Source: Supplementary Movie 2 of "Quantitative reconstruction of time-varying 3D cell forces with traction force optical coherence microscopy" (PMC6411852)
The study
The authors develop a label-free method to measure the forces single cells exert in 3D. Isolated NIH-3T3 mouse fibroblasts sit in Matrigel containing 1 µm scattering polystyrene beads; bead movements report deformation of the gel.

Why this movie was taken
It shows the substrate deformation data for three cells, before forces are calculated. These are 3D plots made from the images, not raw images. Panels a, b and c are cells 1, 2 and 3, recorded in separate experiments. Arrows are bead displacements relative to each bead's position at the final time point (3 h), so displacement is zero there by definition; arrow lengths are exaggerated. Colour gives magnitude, 0.1 µm (blue) to 2.5 µm (dark red). The black central shape is presumably the segmented cell body. Axes are in µm. One volume every 5 min for 3 h; the clock is h:mm. Cytochalasin D (1 µM final), a contractility inhibitor, was added just after 0:30; a label says whether it is absent or present.

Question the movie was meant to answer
How is the gel deformed around each cell, and does this change over time, before and after the inhibitor?

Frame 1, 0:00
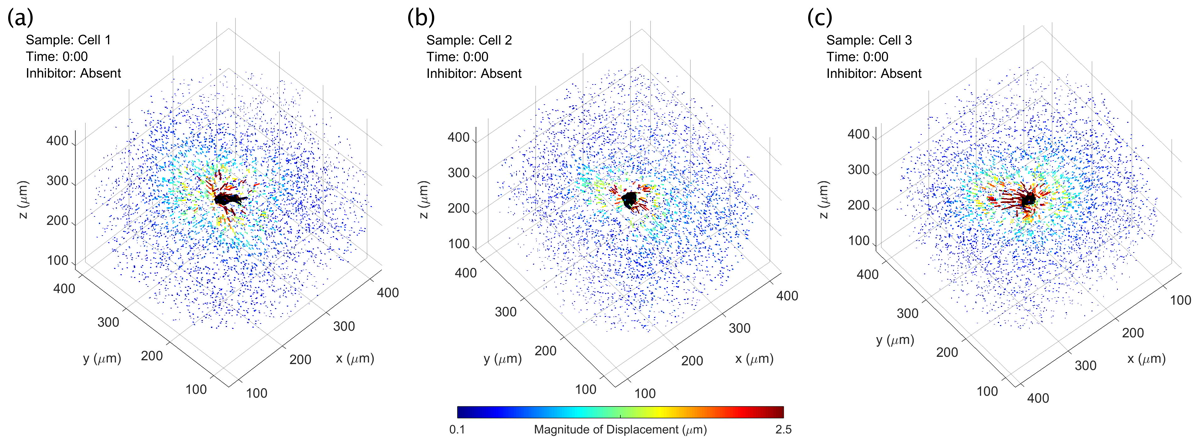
Each fibroblast is already holding the surrounding gel under strain, most likely by pulling on it. In fibroblasts generally, myosin II slides actin filaments to build tension, and integrin adhesions pass that tension to the matrix, here the laminin- and collagen IV-rich Matrigel. The embedded beads move with the gel and so report its deformation. Cytochalasin D will test how much of it depends on actin: the drug caps filament barbed ends (PMC5299216) and disrupts the network that myosin pulls against, so an elastic gel should recoil.

Before the drug, beads beside all three cells are displaced by about 2.5 µm or more, falling to a few tenths of a micrometre towards the edges of the volume, as expected for a small force source in a soft, continuous gel. The arrows around cell 1 run roughly radially, which fits contraction; their heads cannot be resolved here, but the companion force plot of the same cell draws a sparser set whose heads mostly point inward. The cells load the gel unevenly. Cell 1 is elongated, with thin extensions at one end, and strains the gel least beyond that end; cell 2 is compact, with a smaller field split into separate patches; cell 3 strains the gel mainly on one side, suggesting polarized adhesion or protrusion. These values measure the difference from the 3 h state, so any tension or permanent gel remodelling remaining then is hidden.

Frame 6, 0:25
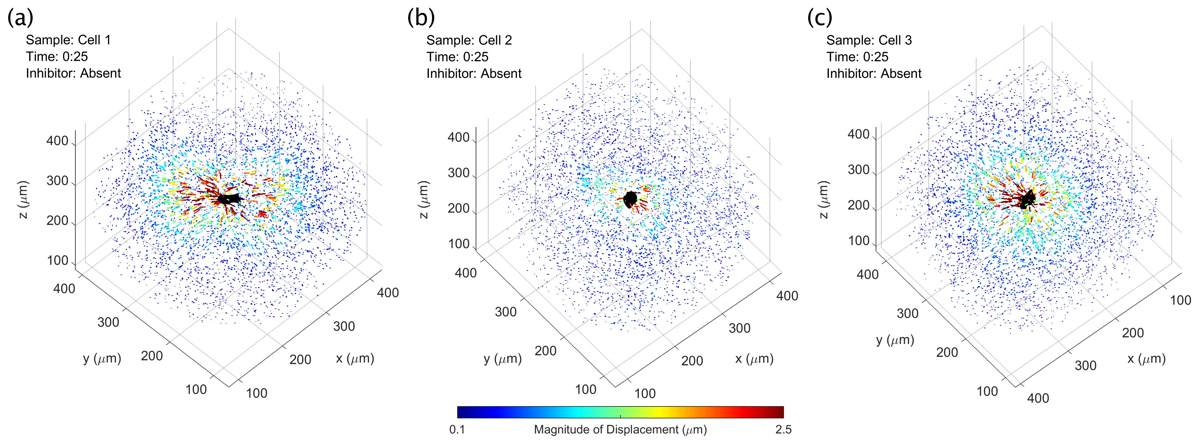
Without any drug, the fibroblasts are changing how they load the gel, each in its own way. Cell 1 is pulling harder and redirecting its pull: the strongly displaced zone spreads along the cell's long axis on both sides. It rises most steeply at the blunt end between 0:05 and 0:20 and then levels off there, while the end with the thin extensions goes on gaining. Those extensions shorten, making the cell about a quarter shorter than at 0:00. That fits myosin-driven contraction that draws in protrusions still attached to the gel, giving a two-ended inward pull; the companion force plot shows arrows pointing towards the cell from both ends.

Cell 3 begins to load the gel above it as well, from about 0:15, but its original side still carries most of the strong displacement, so it has probably added or loaded a few adhesions without losing its polarity. Cell 2 partly relaxes, and mainly on one side: there its displaced patches shrink and the farther one fades, while the beads on the opposite side stay strongly displaced.

Because the reference is fixed, these are real gel movements. Slow gel creep under steady force could enlarge a field, but would not easily explain cell 1's reorientation or cell 2's decline. The pre-drug baseline is therefore not steady.

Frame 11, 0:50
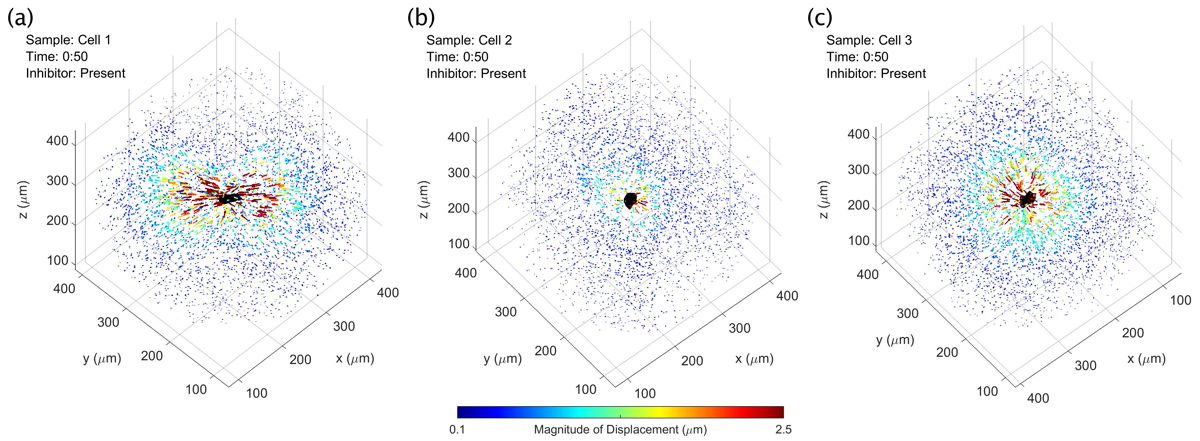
The fibroblasts have not let go of the gel after about 20 minutes of nominal cytochalasin D exposure; cells 1 and 3 deform it more. Cell 1's strongly displaced zone fills in at its formerly weaker end, mostly between 0:25 and 0:35, and its blunt end starts to gain again by 0:35; both then rise only slowly. The cell stays short, its thin extensions drawn in, so the pull and the compact shape go together. Cell 3's field, already creeping upward before the drug, jumps above the cell between 0:30 and 0:35. By 0:50 it is broader on more sides, although the original side and the gel above still carry most of it and the gel below carries least. Cell 2 weakens further: its one strongly loaded side holds until about 0:35 and then declines.

The drug probably still has to diffuse through the gel, reach an effective concentration and dismantle the actin network, while myosin keeps pulling. In other cells, cytochalasin can briefly trigger contraction of the severed network, but cell 1's growth began beforehand, and one of its largest steps was already complete at 0:30, the last volume without drug. The abrupt step in cell 3 coincides with drug addition, so disturbance of the gel may contribute.

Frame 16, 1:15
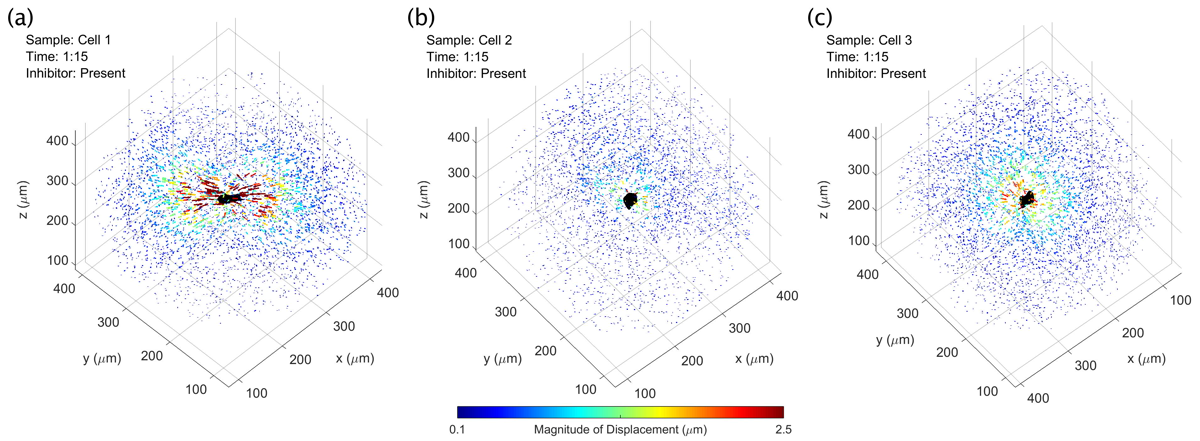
Cells 1 and 3 are now losing their grip on the gel, the first clear relaxation after cytochalasin D in the cells that had been pulling harder. Cell 3 leads. Beads beside it fall from about 2.5 µm or more to mostly 1–2 µm, and the deformed zone shrinks from all sides, stepwise from about 0:55 to 1:15, leaving most of what remains on its original side and above. Its body outline shows no lasting change, so tension is falling without obvious detachment or collapse. Probably actin filaments are being lost faster than they are rebuilt, leaving myosin less network to pull against while the stretched gel recoils. A gradual fall fits slow drug action, viscous gel recovery, or both.

Cell 1 peaks at about 0:55–1:00 and then begins to give way, more slowly. By 1:15 the area of strongly displaced gel around it has shrunk by about a third, against about three quarters for cell 3, and the blunt end loses more than the end with the extensions. Beads close to both ends remain strongly loaded. Perhaps its aligned actin bundles disassemble more slowly, but it also started higher and the saturated scale hides some loss: farther out, where the scale is not saturated, displacement falls by about a quarter around cell 3 and a sixth around cell 1.

Cell 2 weakens further, its last strongly displaced beads relaxing and a faint residue remaining beside and above it; because its decline began before the drug, cytochalasin cannot take all the credit.

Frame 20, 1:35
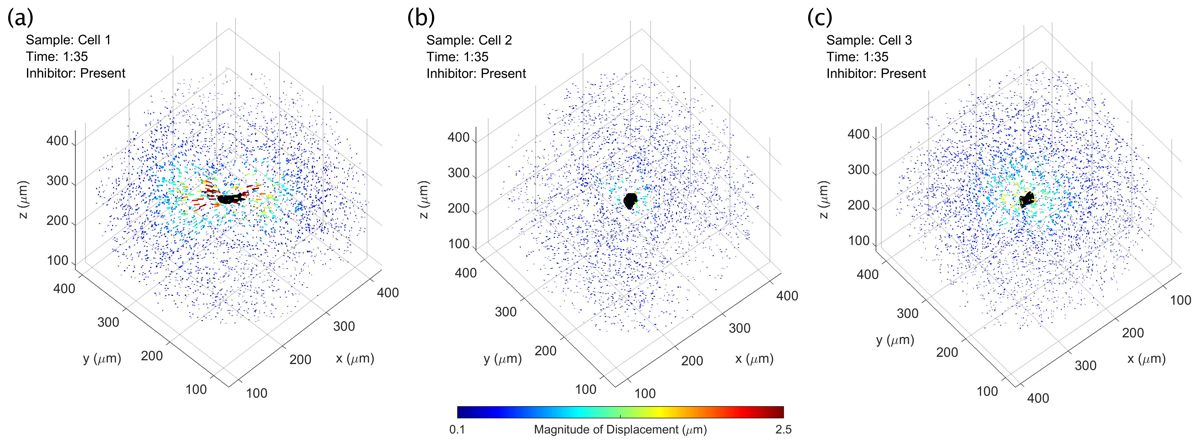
Cell 1 now loses tension quickly. The strongly displaced beads thin out at both ends of its long axis and the zone draws in toward the cell, with many beads that had moved about 2–2.5 µm falling to around 1–1.5 µm by 1:35; only a few close to the ends stay near 2.5 µm. The end with the extensions, which had held on longer, drops sharply between 1:15 and 1:25 and ends up the weaker of the two, but both stay loaded. That suggests tension is draining from the same aligned actin bundles while the end adhesions still hold, rather than one end tearing free, which should empty its field abruptly. The body stays elongated and becomes slimmer, with its thin extensions clearer again, so force is falling without cell rounding.

Cell 3 continues its gradual decline, leaving mostly 1 µm or so beside the cell, a little more on its original side and above than elsewhere. Cell 2 keeps only a faint residue close to its surface. Relaxation in both strongly pulling cells fits progressive actin disruption by cytochalasin D, with the gel's viscous recovery probably slowing the recoil. Without an untreated control, spontaneous relaxation is not excluded.

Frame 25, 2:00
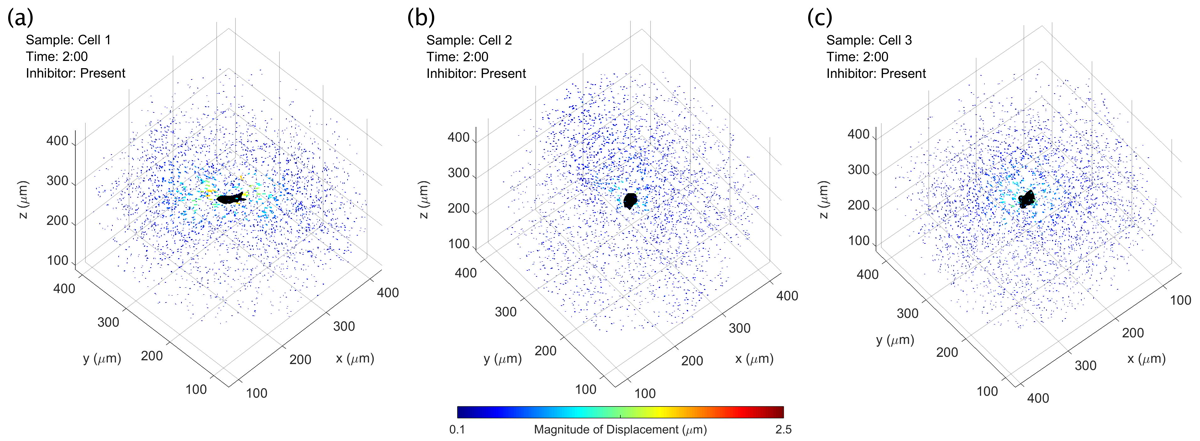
Cell 1 has now lost most of the tension it was holding, and it has done so steadily rather than by a sudden release. The most strongly displaced beads near its ends fall from about 2.5 µm to about 1.5 µm, step by step across the interval, and most beads there now show 1 µm or less. The two-ended pattern survives and the body stays elongated, slightly longer than at 1:35, supporting gradual loss of contractile actin while some attachment persists. As the cell's inward pull fades, the recoiling gel may be drawing its ends back out; microtubules could also hold or extend thin processes, so an elongated shape need not mean tension remains. Cell 3 continues to decline, from around 1 µm beside the cell to about 0.8–0.9 µm on its original side and above, and about 0.5–0.7 µm elsewhere.

Cell 2 keeps only its faint residue until 1:55; then, at 2:00, a broad region above and to one side shifts by a few tenths of a micrometre. This is probably gel drift or imperfect alignment rather than renewed pulling, because it appears in one step, reaches far from the cell and does not peak at its surface.

All fields must reach zero at 3 h, so the timing of decline is informative, but its endpoint is not.

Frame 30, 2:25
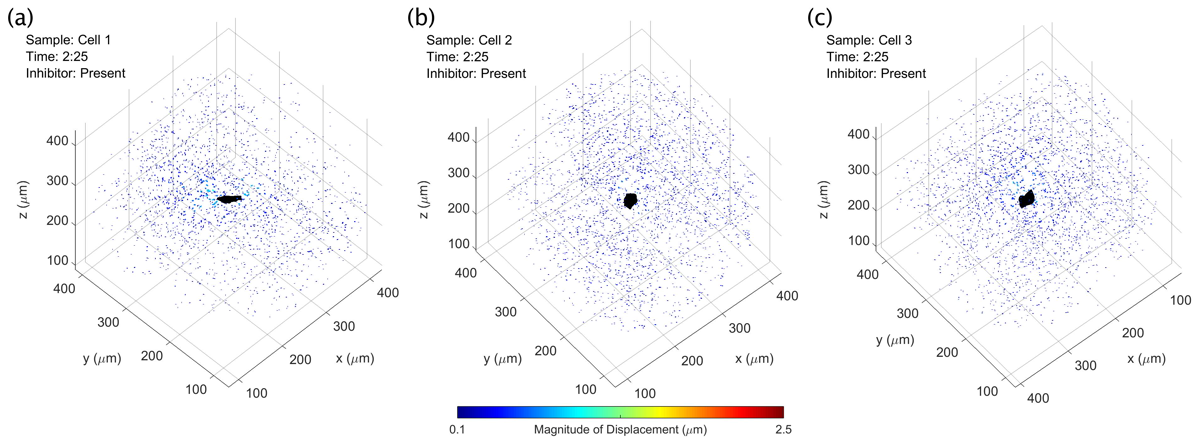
Cell 1 is still gradually giving up the tension that remains: the most displaced beads near its ends fall from about 1.5 µm to about 0.8 µm. The end with the thin extensions has the smaller displaced zone through the interval, most obviously at 2:10 and 2:25, but at 2:25 the most displaced beads at the two ends still match, so this is an uneven decline and not clear adhesion release. The drawn outline also loses its thin extensions at 2:25 in a single step, which may be a limit of the segmentation and not a retraction. The body remains elongated, so cytochalasin is probably still draining contractile actin without rounding the cell, while the gel recoils viscoelastically. Cell 3 relaxes too, from about 0.8–0.9 µm on its stronger sides to about 0.5–0.6 µm, with the remainder mainly above the cell.

Cell 2 has almost no cell-centred field left. The broad shift seen at 2:00 vanishes by 2:05, returns at 2:10, then appears below the cell by 2:20, which strengthens the case for drift or misalignment. Cell 1's gel shows a similar brief, distant shift at 2:10. Changes of a few tenths of a micrometre far from a cell therefore say little about its force.

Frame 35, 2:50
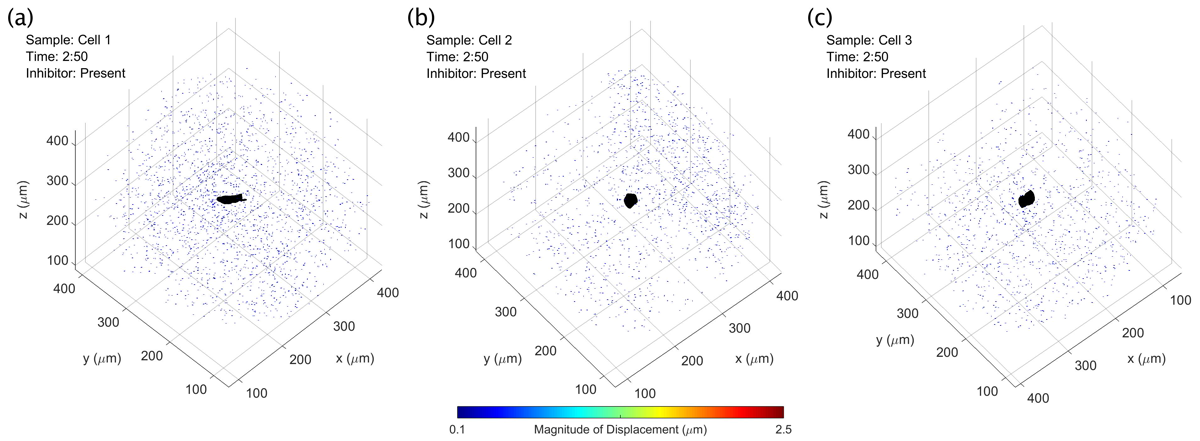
Cells 1 and 3 now strain the gel only slightly more than they will at 3 h. Around cell 1, the two ends are about equally loaded at 2:30, so the imbalance at 2:25 was not evidence of adhesion release. Nearby beads then fall from about 0.7 µm to a few tenths of a micrometre, mostly by 2:35. The outline at 2:30 is the same extension-free shape as at 2:25, and the thin extensions are back at 2:35, which points to a brief segmentation gap more than to retraction and regrowth. The body stays elongated, consistent with loss of contractile actin without collapse of the cell.

Cell 3's residual strain still lies mainly above the cell. It fades through 2:35, is overlaid by a volume-wide shift at 2:40, and is almost gone by 2:45. That last abrupt drop is probably drift disappearing, not sudden relaxation. Cell 2 has no clear cell-centred field; its distant shifts keep changing place.

This convergence is partly imposed by the reference, so it does not show that the cells are force-free. Any tension or permanent gel deformation that persists at 3 h remains invisible.

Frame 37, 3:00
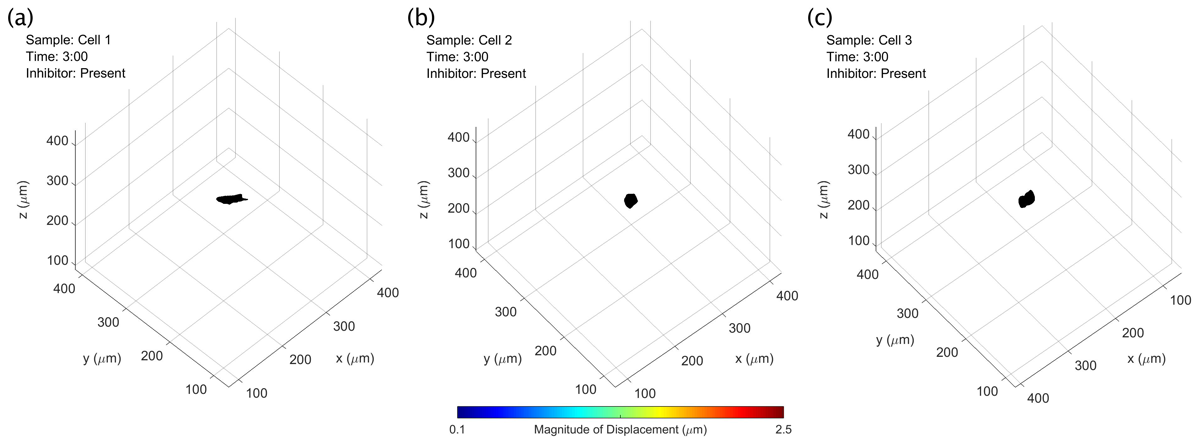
The fibroblasts release no measurable burst of tension in these last ten minutes. Every bead reaches zero at 3:00 because that state is the reference. At 2:55 the remaining displacements are only a few tenths of a micrometre or less and spread far through the gel: they gather on one side of cell 1, and around cell 2 they switch largely to the opposite side. Neither pattern peaks at a cell, so drift or misalignment explains them better than renewed pulling, and sets a practical floor on the forces that can be read.

Cell 1 ends elongated with its thin extension, about a third longer than when it pulled hardest and nearly as long as at 0:00, and cells 2 and 3 keep compact outlines, so the loss of strain did not require gross collapse. Over the whole movie, cells 1 and 3 strained the gel more until about 0:50–1:00, then relaxed over the next two hours, consistent with progressive cytochalasin disruption of actin. Cell 2 had begun relaxing before the drug. A post-inhibitor reference assumes that the drug removes all force and that the gel relaxes fully (PMC7854660), so tension or permanent deformation remaining at 3 h cannot be seen.

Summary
Each fibroblast holds the surrounding Matrigel under strain, most likely because myosin II pulls on actin filaments linked to the gel through integrins. At 0:00, beads next to all three cells are displaced by about 2.5 µm or more, falling to a few tenths of a micrometre farther away. Before the drug, cell 1 reorganizes its load toward the two ends of its long axis as its thin extensions shorten, cell 3 starts to load the gel above it while staying one-sided, and cell 2 partly relaxes. Cells 1 and 3 strain the gel more until about 0:50–1:00, some 20–30 minutes into drug exposure. Both then relax: cell 3 from about 0:55, cell 1 within minutes of it but more slowly, keeping a two-ended pattern and lengthening again. Only weak strain remains by 2:25. Cytochalasin D probably dismantles the actin network gradually while the viscoelastic gel recoils, without gross collapse of the cells. Strain at 3:00 is zero by definition, so any remaining tension or permanent gel deformation is hidden.

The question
The movie answers this clearly for the pattern and timing of deformation, but only partly for the drug's effect. Strain is greatest beside each cell and uneven at 0:00. By 0:50 it is two-ended around cell 1, weak around cell 2, and broader around cell 3 though still weakest below it. It changes before the drug, and the two strong fields decline afterwards, as the 1:15, 1:35 and 2:25 frames show. Cytochalasin is the likely cause, but the delay, cell 2's earlier decline, the lack of an untreated control and the imposed zero at 3:00 prevent proof. Distant shifts of a few tenths of a micrometre late on limit what can be read as cell force.

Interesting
Cell 1 changes from a roughly radial field at 0:00 to a two-ended one while it shortens by about a quarter, then regains most of its length as the strain drains. Its actin bundles may align and draw in the extensions before the drug, then lose tension while the end adhesions hold and the gel pulls the ends back out. The pattern is clear apart from brief gaps in the drawn outline; the mechanism is a guess. Live imaging of LifeAct, paxillin and microtubules alongside bead tracking would test it.

Cell 3 relaxes faster than cell 1: by 1:15 its strongly displaced area is down about three quarters, cell 1's about a third. Elongated cells with aligned bundles may resist cytochalasin longer, cell 1 may simply start from a higher, saturated level, or the drug may have arrived at different times in these separate experiments. With one cell of each kind, confidence is low. Many cells of both shapes, with a fluorescent tracer to time delivery, would separate these.

Cell 3's field jumps upward just as the drug is added, although it had begun to spread that way before, while cell 1's continues to grow. This could be new adhesion loading, brief drug-induced contraction or mechanical disturbance. Confidence is low. Vehicle additions, pretreatment with a myosin inhibitor such as para-nitroblebbistatin, and a reference taken after cell lysis would help.

